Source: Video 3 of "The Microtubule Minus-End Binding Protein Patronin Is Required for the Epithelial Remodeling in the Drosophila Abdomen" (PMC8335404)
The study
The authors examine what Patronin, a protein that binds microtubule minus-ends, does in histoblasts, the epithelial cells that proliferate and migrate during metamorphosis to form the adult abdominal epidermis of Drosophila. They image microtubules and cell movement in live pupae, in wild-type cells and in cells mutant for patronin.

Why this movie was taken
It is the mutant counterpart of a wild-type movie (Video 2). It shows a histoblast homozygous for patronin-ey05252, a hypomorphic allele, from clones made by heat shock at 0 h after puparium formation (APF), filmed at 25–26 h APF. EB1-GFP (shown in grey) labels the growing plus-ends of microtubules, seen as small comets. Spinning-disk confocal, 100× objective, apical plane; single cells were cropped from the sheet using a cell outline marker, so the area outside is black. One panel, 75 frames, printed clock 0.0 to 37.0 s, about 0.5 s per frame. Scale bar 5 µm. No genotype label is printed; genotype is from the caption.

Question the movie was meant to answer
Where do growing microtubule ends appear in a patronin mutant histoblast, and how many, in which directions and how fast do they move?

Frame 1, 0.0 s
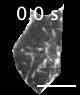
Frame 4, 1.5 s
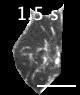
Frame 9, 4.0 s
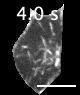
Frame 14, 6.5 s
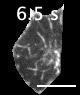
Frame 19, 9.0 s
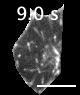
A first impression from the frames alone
The 'mixed' polarity may be mostly one off-centre radial array pointing outward from the straight side. Seen: most comets that can be followed for several seconds move away from the straight side or mid-cell. Blunt-half ends go bluntward or to the shoulder, mid and lower ends go to the curved side, and a few go to the pointed end. A diffuse haze with short dashes around it sits just inside the band (about 6-12 s and 26-31 s), as an out-of-focus aster might look. Exceptions exist: one arm of the V and one lower comet grow toward the straight side. Inference: directions that look mixed against the long axis could be largely ordered against an eccentric origin. With Patronin reduced, a centrosome or other gamma-tubulin site might then supply much of the apical growth. The notes call the polarity mixed and do not test a radial frame.

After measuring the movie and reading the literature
Mutant cell's microtubules grow outward, as already published
In one fly epidermal cell low in Patronin, 48 of 62 tracked growing microtubule ends moved away from a region on the cell's straight side, a radial pattern the paper already describes for this movie, and the one wild-type cell filmed shows a weaker version of it.

What cannot be tested comes first. This movie has no centrosome or gamma-tubulin marker and no z-stack, so the proposed cause is open, and the comparison is one mutant cell against one wild-type cell.

The first reader proposed that comet directions in this patronin mutant histoblast look mixed only against the long axis, and are mostly outward from one off-centre region. The direction part holds in this cell. Of 62 scorable tracks, 48 point away from a hub on the straight side and 13 point inward. The best-origin cosine is 0.505, against 95% levels of 0.259 for random flips and 0.361 for shuffled vectors. An origin fitted on one half of the movie predicts the other half: 23 of 32 and 25 of 31 outward. Most of the longest tracks show clear moving fronts.

Cell shape gives some outward bias for free, because ends born anywhere stop at the border. Simulating that gives about 57% outward, and 0 of 150 runs reached the data. The same tracker scores a synthetic aster at 0.913, so the real cell is ordered but far from a clean aster.

Three parts are softer. The origin lies in the right half of the cell but is not pinned to the band, and its advantage over the cell centre is borderline. Track starts are spread evenly out to about 4 um, though crowding in the bright band may hide some. Haze is weakly supported early and not late. An aster partly below the focal plane would fit, but that is inference.

The wild-type cell is also ordered: 135 of 196 tracks outward, beyond its own shape control and in both held-out halves. Thinned to the mutant's track number, it reaches the mutant value in 4% of draws. The mutant is probably more radial, but radial order is not confined to it.

The source paper already states the finding for this very movie: a more radial pattern with most microtubules converging in one spot and occasional growth from other sites. Supplementary Figure 1B' shows a star in another mutant cell, and the Introduction calls it a switch to centrosomal organisation. The paper plots no radial direction score; its angle plot is wild type only. I saw no centrosome marker in mutant cells, and wild-type interphase cells lack a Cnn focus.

Radial or centrosome-enriched arrays after losing CAMSAP2 or Patronin are known elsewhere. What is left here is a set of numbers for a published statement, and a caution that wild type is not free of outward order. It is otherwise ordinary.

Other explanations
For the pattern: 
1. Ordinary histoblast organisation, many small foci with a general outward bias, not mutant-specific. For: wild type 135 of 196 outward, and 65 of 96 and 73 of 102 in held-out halves. Against: wild type thinned to 63 tracks reaches the mutant value in only 4% of draws. About 22%. 
2. Cell shape alone: contributes about 56-57% outward, but 0 of 150 simulations reached the data. About 5% as the whole cause. 
3. Tracking artefact: kymographs and synthetic movies argue against it. About 3%. 
For the identity of the source, all untested: 
4. A non-centrosomal cluster (remaining Patronin foci or junctional sites on the straight side): the paper finds no interphase Cnn focus in wild-type histoblasts. About 40%. 
5. Golgi: the paper places it basally. About 10%.

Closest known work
PMC8335404 (opened; source, nearest): same movie, same conclusion, stated qualitatively. Left over here: a per-track polarity test with shape control, and the weaker order in one wild-type cell. 
PMC5898915 (opened): CAMSAP2 silencing in human endothelial cells gives a mostly centrosome-anchored radial array; same logic in cultured cells, with a centrosome stain. 
PMC12697561 (opened): Patronin disruption in the Drosophila germband lowers apical microtubules and raises centrosome-associated ones by about 32-40%; other tissue, embryo shRNA. 
PMC8253823, PMC4958304, PMC4943857 (not opened, abstracts only): release-and-capture, and Patronin/Shot arrays in other fly tissues.

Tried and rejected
A strict point aster: starts not concentrated at the hub, and order well below the synthetic aster. 
Pinning the origin to the straight-side band: not resolved; half-movie origins are (54,46) and (44,54). 
Haze as a repeated out-of-focus aster: weak early, unsupported late. 
Mutant-only radial order: weakened by wild type. 
First synthetic and null run returned no output and was rerun smaller; the second isotropic repeat did not finish, so isotropic imaging rests on one synthetic movie.

